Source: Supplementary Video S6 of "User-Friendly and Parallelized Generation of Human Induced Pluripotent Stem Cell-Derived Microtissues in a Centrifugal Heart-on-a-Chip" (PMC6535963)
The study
The authors build a chip in which heart muscle cells are spun by centrifuge into small dog bone-shaped chambers (shaft 150 µm wide, 1 mm long) to form microtissues, fed through a porous membrane from a medium channel above. They measure beating from bright-field video with their own motion-tracking software.

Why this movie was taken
It belongs to a drug test in which one microtissue is filmed before, during and one day after treatment. This is the during-treatment recording: cardiomyocytes from human iPSC line GM25256, day 6 of culture, 5 min after 1 µM isoproterenol (a β-adrenergic agonist) was added to the medium. No fluorescent marker is used. Top left: bright-field video. Top right: same video with red arrows showing computed local movement. Bottom: spatially averaged speed (µm/s) against time (s), drawn in full from the start; a red dot marks the current time. Recorded at 17 frames per second. Scale bar 150 µm.

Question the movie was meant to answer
How does the microtissue move during isoproterenol exposure, at what rate, and in which directions?

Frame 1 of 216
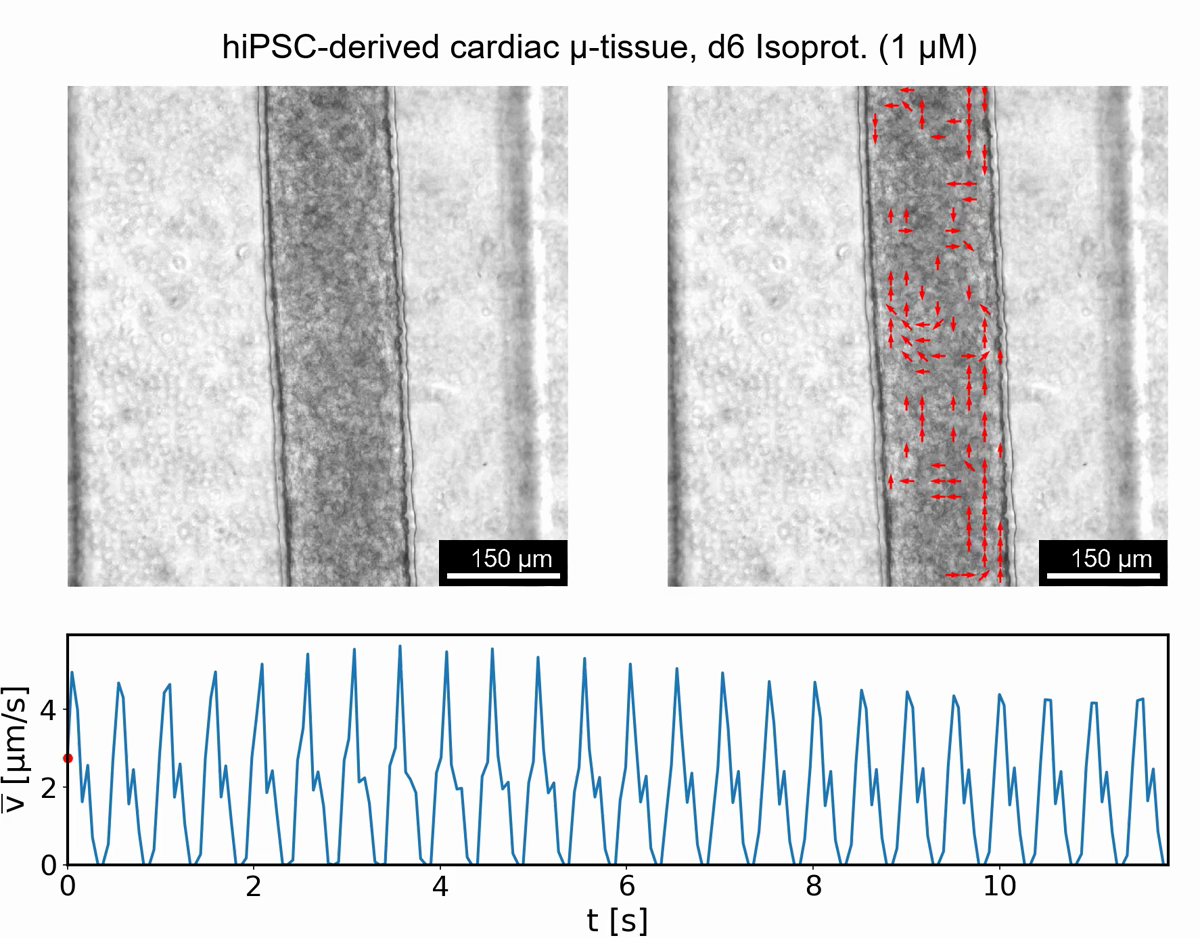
The heart muscle cells are packed into the 150 µm-wide shaft of the chamber as one dense, continuous strip, in which individual cells can hardly be told apart. In such tissues, pacemaking cells fire spontaneously, gap junctions spread the action potential, and calcium entry triggers calcium release and sarcomere shortening; calcium reuptake then lets the cells relax. Isoproterenol acts on β-adrenergic receptors to raise cAMP and activate protein kinase A. In other cardiac preparations this speeds pacemaking, calcium cycling and relaxation, so the test here is whether this young tissue responds.

The tissue is now in the early upstroke of a contraction: mean speed is about 2.7 µm/s and about to climb to 5. Many cells near one side wall move along the shaft, downward in the upper part and upward in the lower part, so the tissue is shortening toward a zone between them. Sideways and mixed motion elsewhere suggests that shortening is only partly aligned, or that motion there is near the tracking limit.

The full trace shows 24 beats in 11.8 s, roughly 2 Hz or 120 per minute, with speed falling to near zero between beats, as expected of well-coupled cells. In the study's pre-drug recording the tissue beats only about 46 times per minute, so its pacemaking is now about 2.6 times faster. That fits β-adrenergic stimulation, although one tissue without a vehicle control cannot exclude a part played by medium change or temperature.

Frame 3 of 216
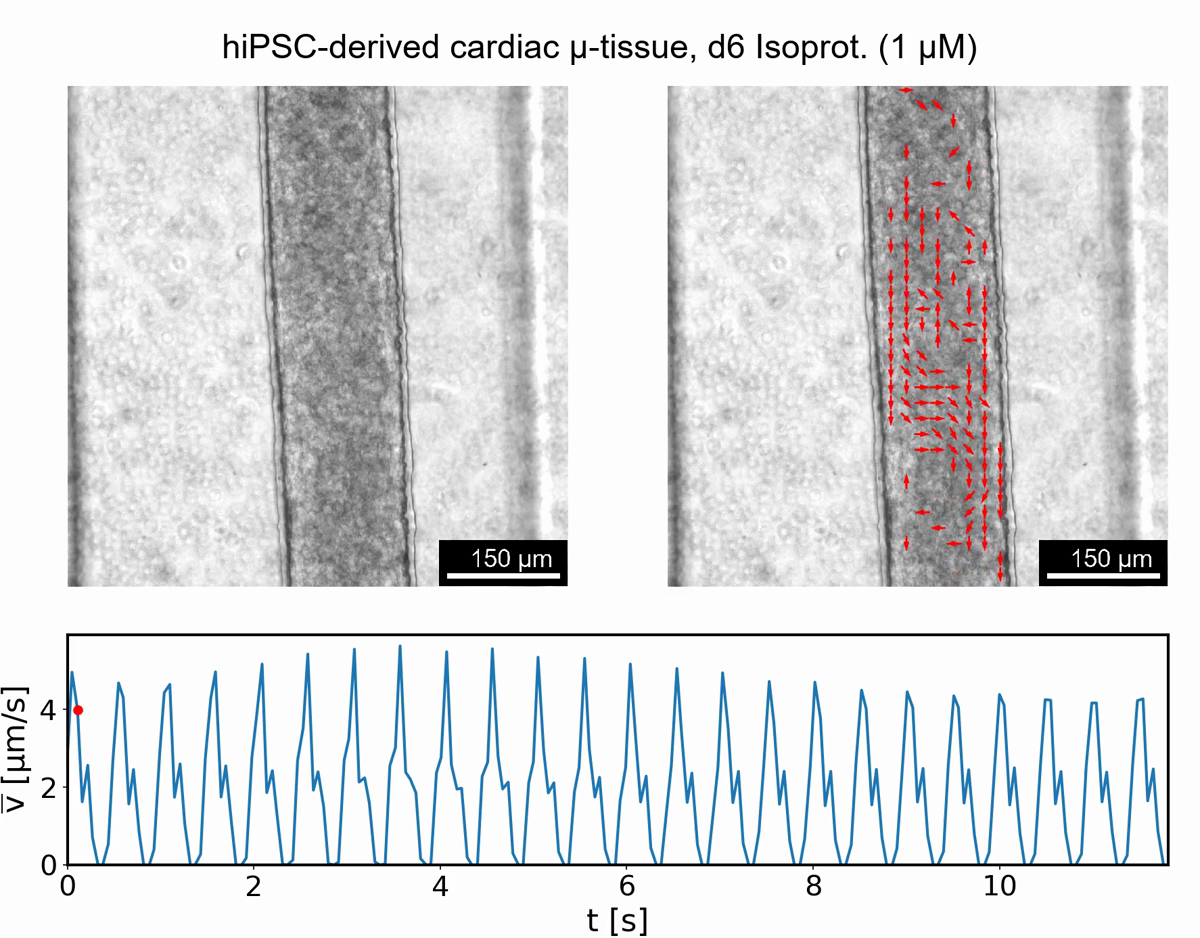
The cells pass peak speed, about 5 µm/s at 0.06 s, and are still moving at about 4 µm/s at 0.12 s, within the beat's first and larger speed peak. Movement along the lower part of the side wall has reversed from upward to downward, while the middle of the tissue also moves mainly downward along both walls and the upper end grows quiet. The inward shortening I described in the first note was therefore brief and does not describe the whole upstroke.

One explanation is that stronger shortening beyond the field pulls this segment along the shaft; another is that the lower cells are already re-lengthening while others still shorten. Mean speed cannot separate these because it has no sign. A travelling action potential is unlikely to cause the shift: at conduction speeds of centimetres per second or more, reported for similar cells, it would cross this field within about one frame. Uneven force or attachment is more likely.

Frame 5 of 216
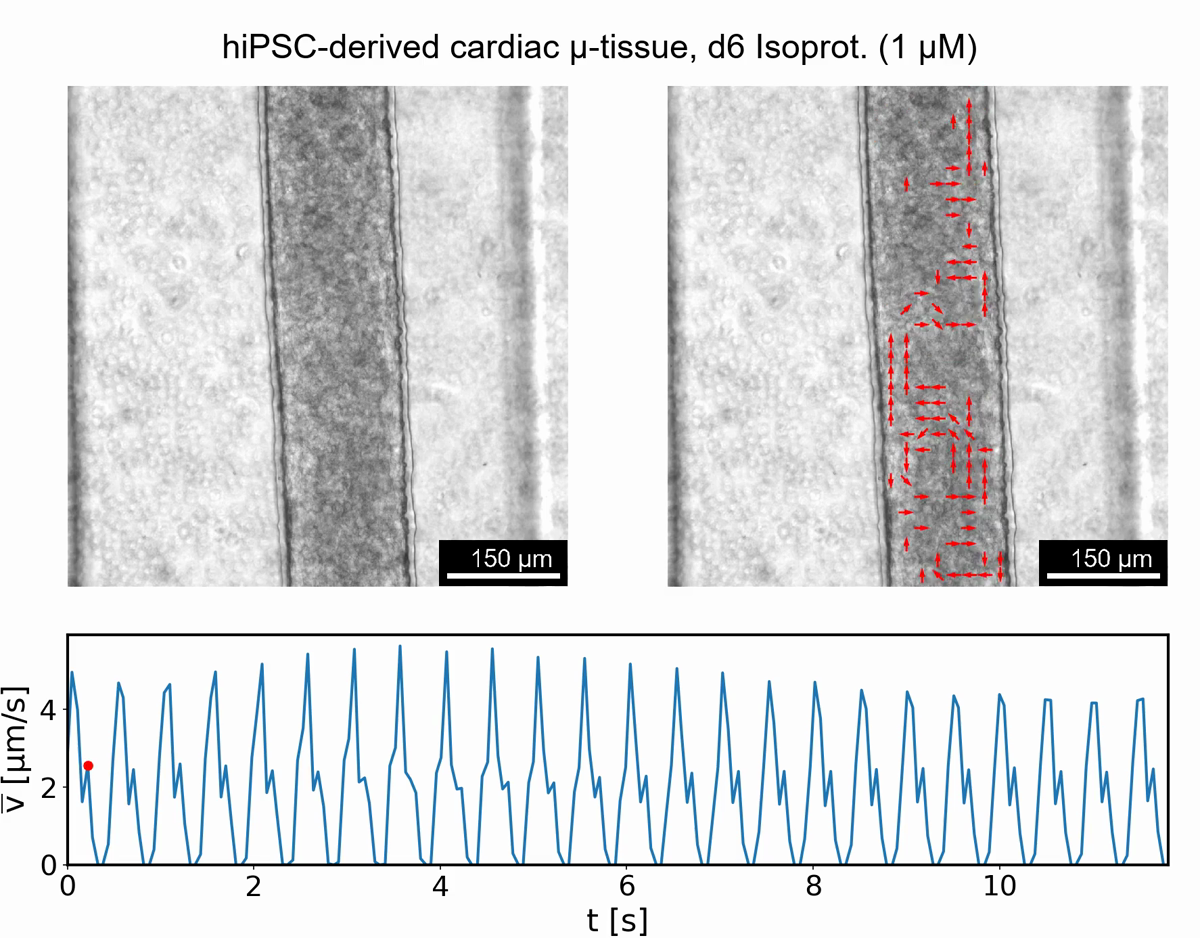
The tissue has passed from shortening into relaxation. Mean speed dipped to about 1.6 µm/s near 0.16 s as the cells turned around, then rose to about 2.5 µm/s at 0.22 s, the beat's second, smaller peak. The cells along one wall in mid-tissue, which had moved downward, now move upward; their inner neighbours have swapped one sideways direction for the other, and cells along much of the opposite wall also move back up.

This return makes early re-lengthening a less likely reading of the downward shift in my last note, at least for mid-tissue; it fits a pull during contraction that is now recoiling. Calcium is probably being pumped back into the sarcoplasmic reticulum and out of the cells, so cross-bridges detach and stretched tissue springs back. Speed did not reach zero at the turn, probably because regions reverse at slightly different moments, though 55 ms sampling could also miss a brief stop. Before the drug, the same tissue held its contraction almost still for about 0.1 s before relaxing. Here it passes straight into recoil, which fits earlier calcium removal under isoproterenol but could also follow from the faster beating itself.

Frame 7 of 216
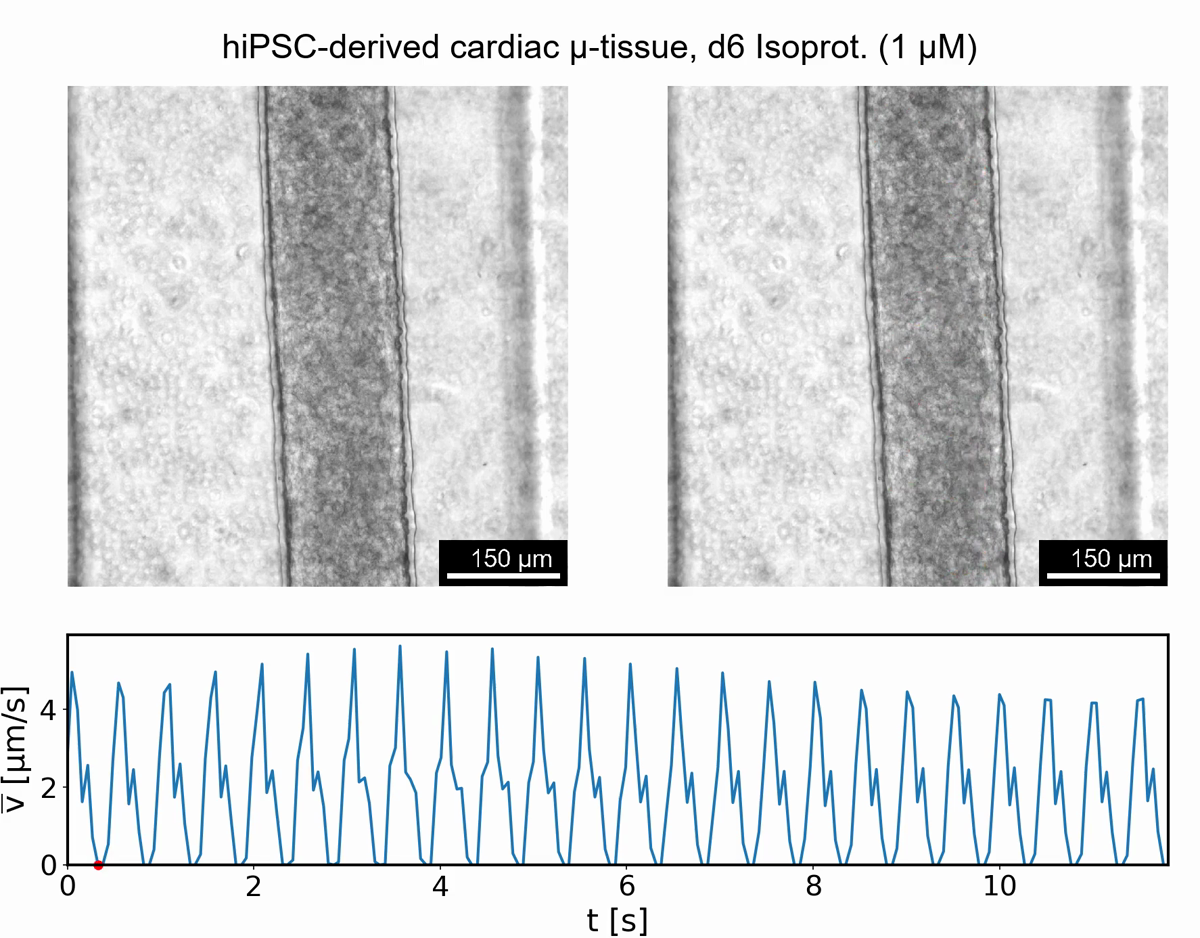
The tissue completes relaxation and enters its brief mechanical rest. Mean speed falls from about 2.5 µm/s to 0.7, then reads zero at about 0.33 s, when no movement is detected anywhere. The last cells to stop lie mainly in mid-tissue: those along one wall still move upward and their inner neighbours sideways, as in the last note, while the ends have already gone quiet. Because these directions persist, this looks like recoil running out, probably as the remaining cross-bridges detach. Mid-tissue may simply have been displaced farthest, so lasting motion there need not mean slower calcium removal.

A zero reading could hide creep below the tracking limit, so it does not prove complete relaxation. The trace leaves zero again just after 0.38 s, giving about 0.1 s of rest in a cycle of roughly 0.5 s. Pacemaking cells are probably already depolarizing toward the next beat. Relaxation takes only about 0.15 s, against more than 0.35 s in this tissue before the drug. In other cardiac preparations, protein kinase A speeds relaxation by phosphorylating phospholamban and troponin I (PMC9870330), which would help preserve rest at high rates. The shortening fits that, but faster beating alone can also speed relaxation, and neither protein is reported here.

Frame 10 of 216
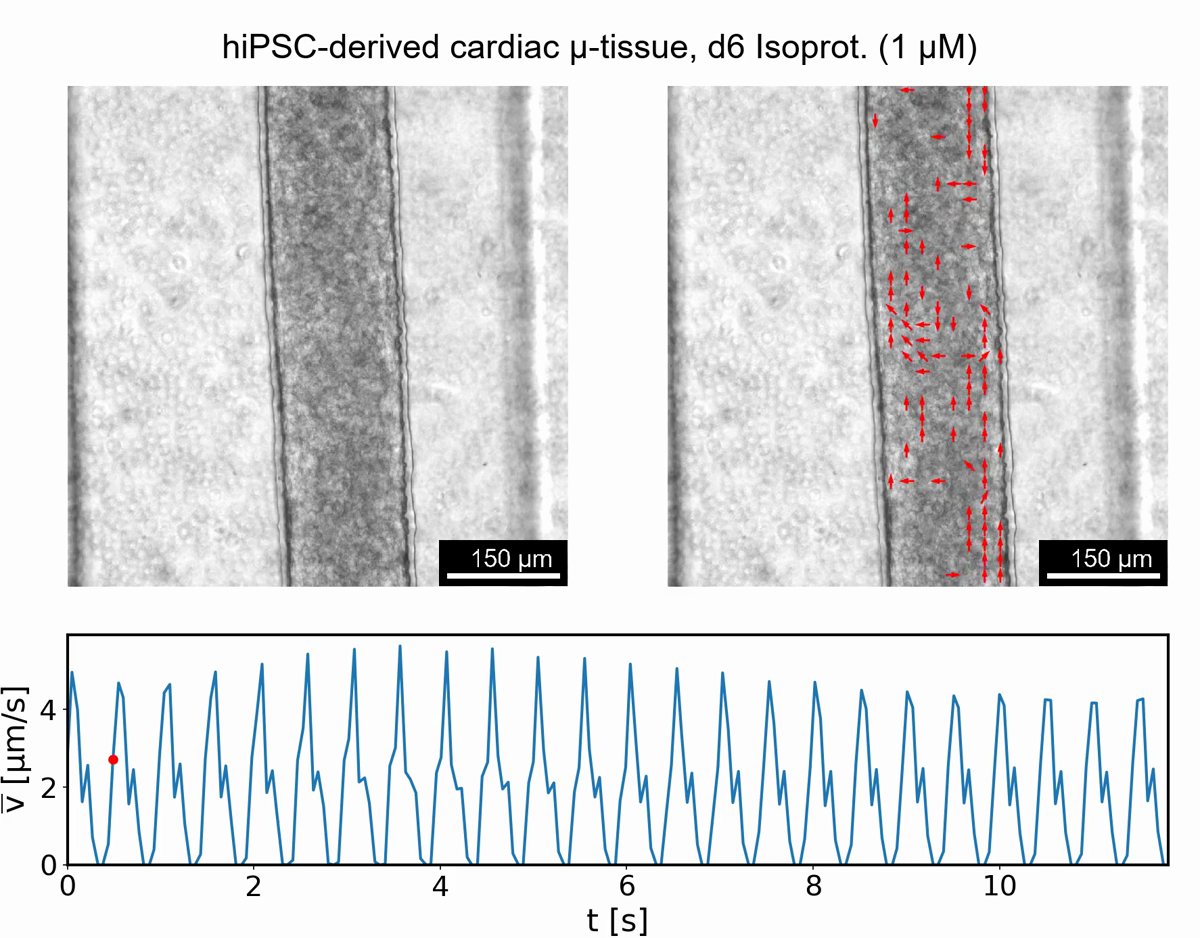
The tissue has left its rest and is contracting again. The first cells to move lie mostly in the upper part of the strip and shift upward while mean speed is only about 0.5 µm/s (0.44 s). By 0.50 s speed is about 2.7 µm/s. Upper cells along one side wall have reversed to move downward while those below move upward, again converging; mid-tissue cells near the opposite wall move upward, with some neighbours moving sideways.

This repeats the inward pattern of the first note at matching speed, so it is probably a regular stage of contraction rather than tracking noise. It is not the start of a beat, because an upward shift precedes it. Cells beyond the upper end may pull first, before local sarcomeres develop enough force to oppose them; staggered activation remains possible at this sampling.

The 0.50 s between matching phases supports about 2 Hz, presumably set by pacemaking cells. Before the drug one beat took this tissue about 1.3 s, so isoproterenol probably shortened the interval, although the movie does not show which pacemaking current changed.

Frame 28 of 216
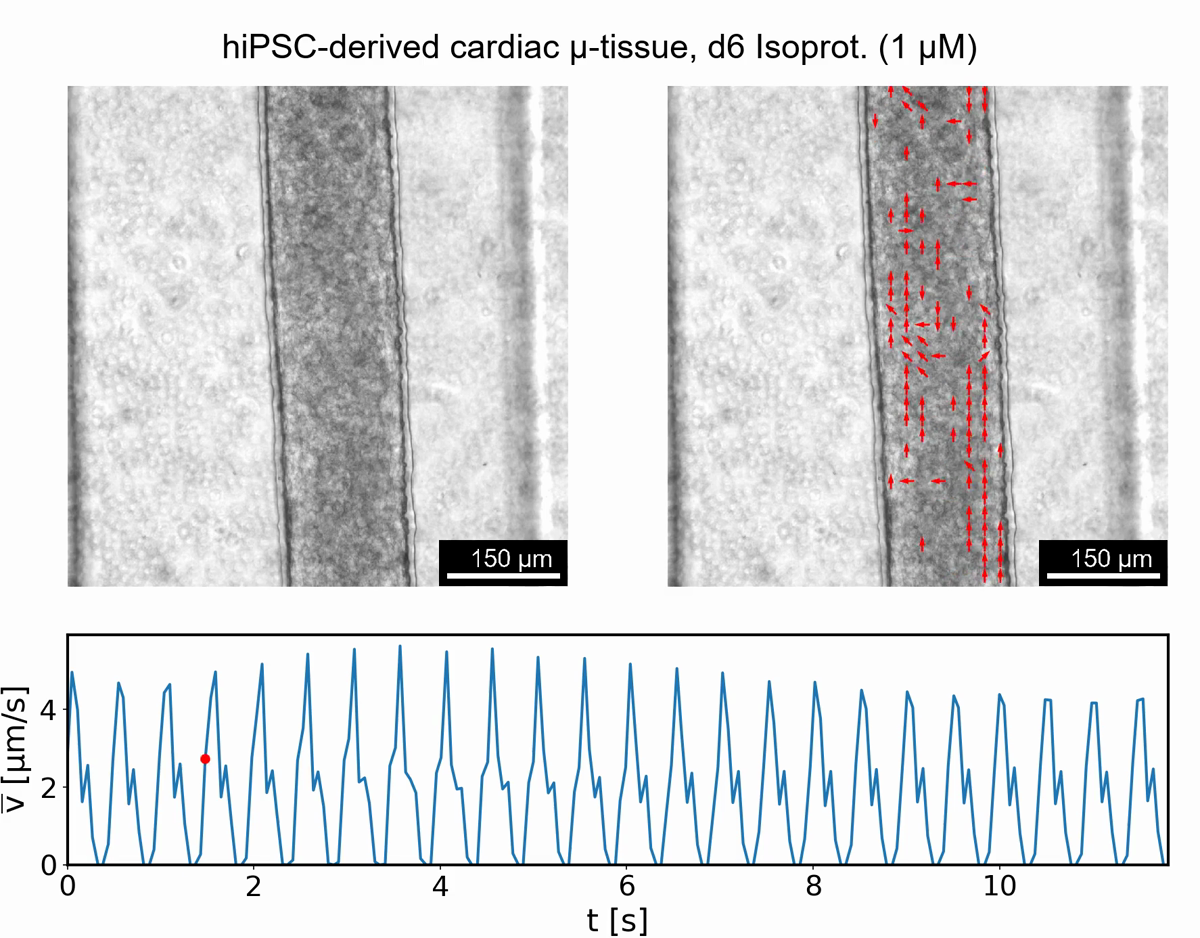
The tissue has completed two more beats and is contracting in almost the same way, so rhythm and mechanical layout look stable over this second. Matching upstrokes at 0.50 and 1.48 s give a period of about 0.50 s, still near 2 Hz. Within the last cycle, cells in mid-tissue again moved mainly downward near peak speed, recoiled upward and stopped. Upper-end cells again moved first; now cells along the lower side wall move upward while some at the upper end move downward.

Such repeatability suggests that one dominant pacemaking source drives coupled cells through the same attachments, though that source is not visible. More lower cells move upward than at 0.50 s, but a slightly different sampling phase could explain this, because nine 55 ms samples span almost exactly one beat. The same explanation covers the slightly lower speed peaks (about 4.6 against 4.9 µm/s): the distance moved per beat stays near 0.95 µm, so contractility need not have changed.

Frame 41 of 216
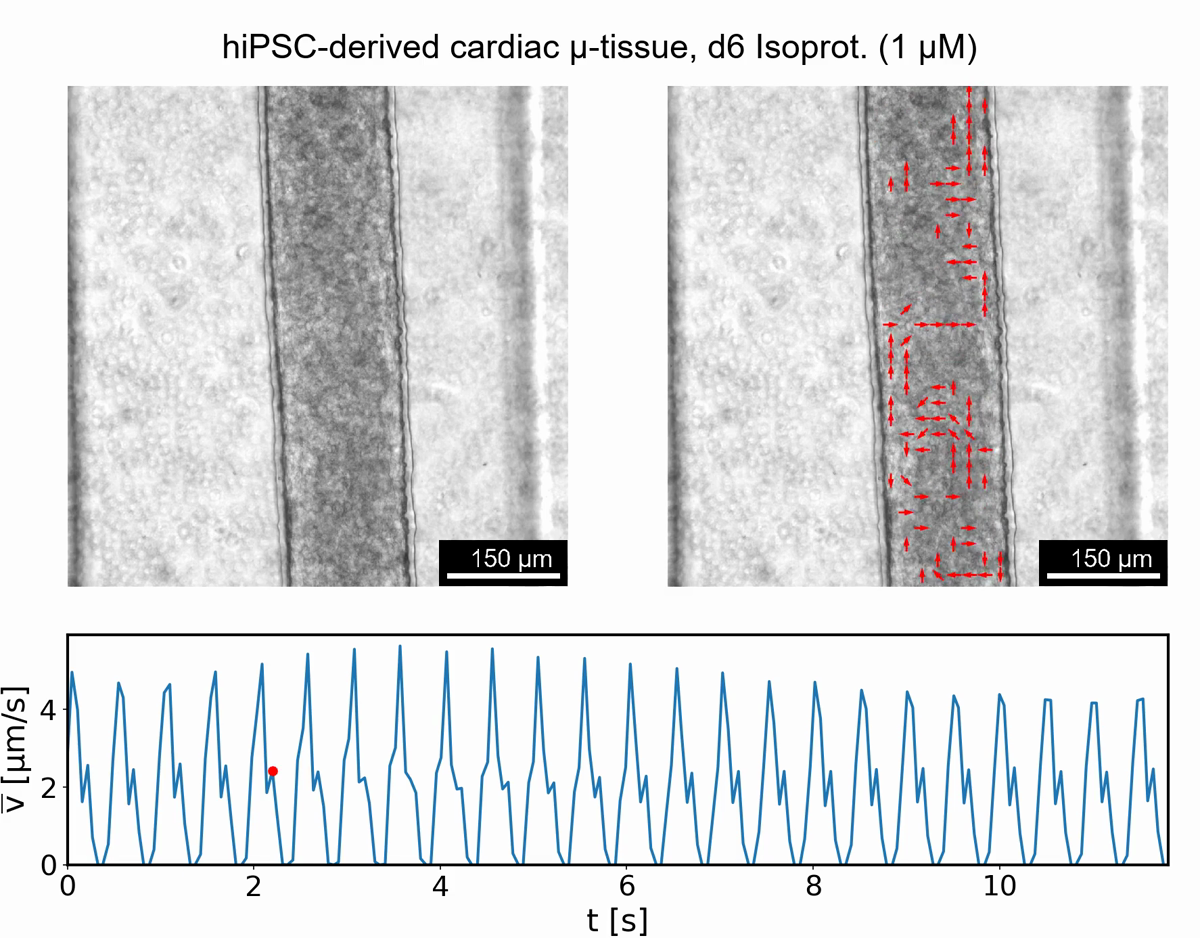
The tissue has finished another beat and is relaxing again in the next, with no visible change in rhythm or mechanical state. Its recoil at 2.20 s nearly matches the one at 1.70 s: cells along one side wall in mid-tissue move upward, others move sideways, and mean speed is again about 2.4–2.5 µm/s. One 0.50 s period therefore still holds, consistent with steady pacemaking and contraction through the same attachments.

The turn from shortening to relaxation supports my earlier idea of staggered reversal. Near 2.15 s, upper-end cells beside the opposite wall already move back up while mid-tissue motion is mixed, and mean speed stays near 1.9 µm/s. Uneven tension or attachment probably lets some regions recoil first; locally faster calcium removal is possible but unmeasured. The arrows point in only a few directions, so tracking may hide small beat-to-beat differences. The tissue was also regular before the drug, at about 1.3 s per beat, so what differs during exposure is the rate rather than the steadiness of pacemaking.

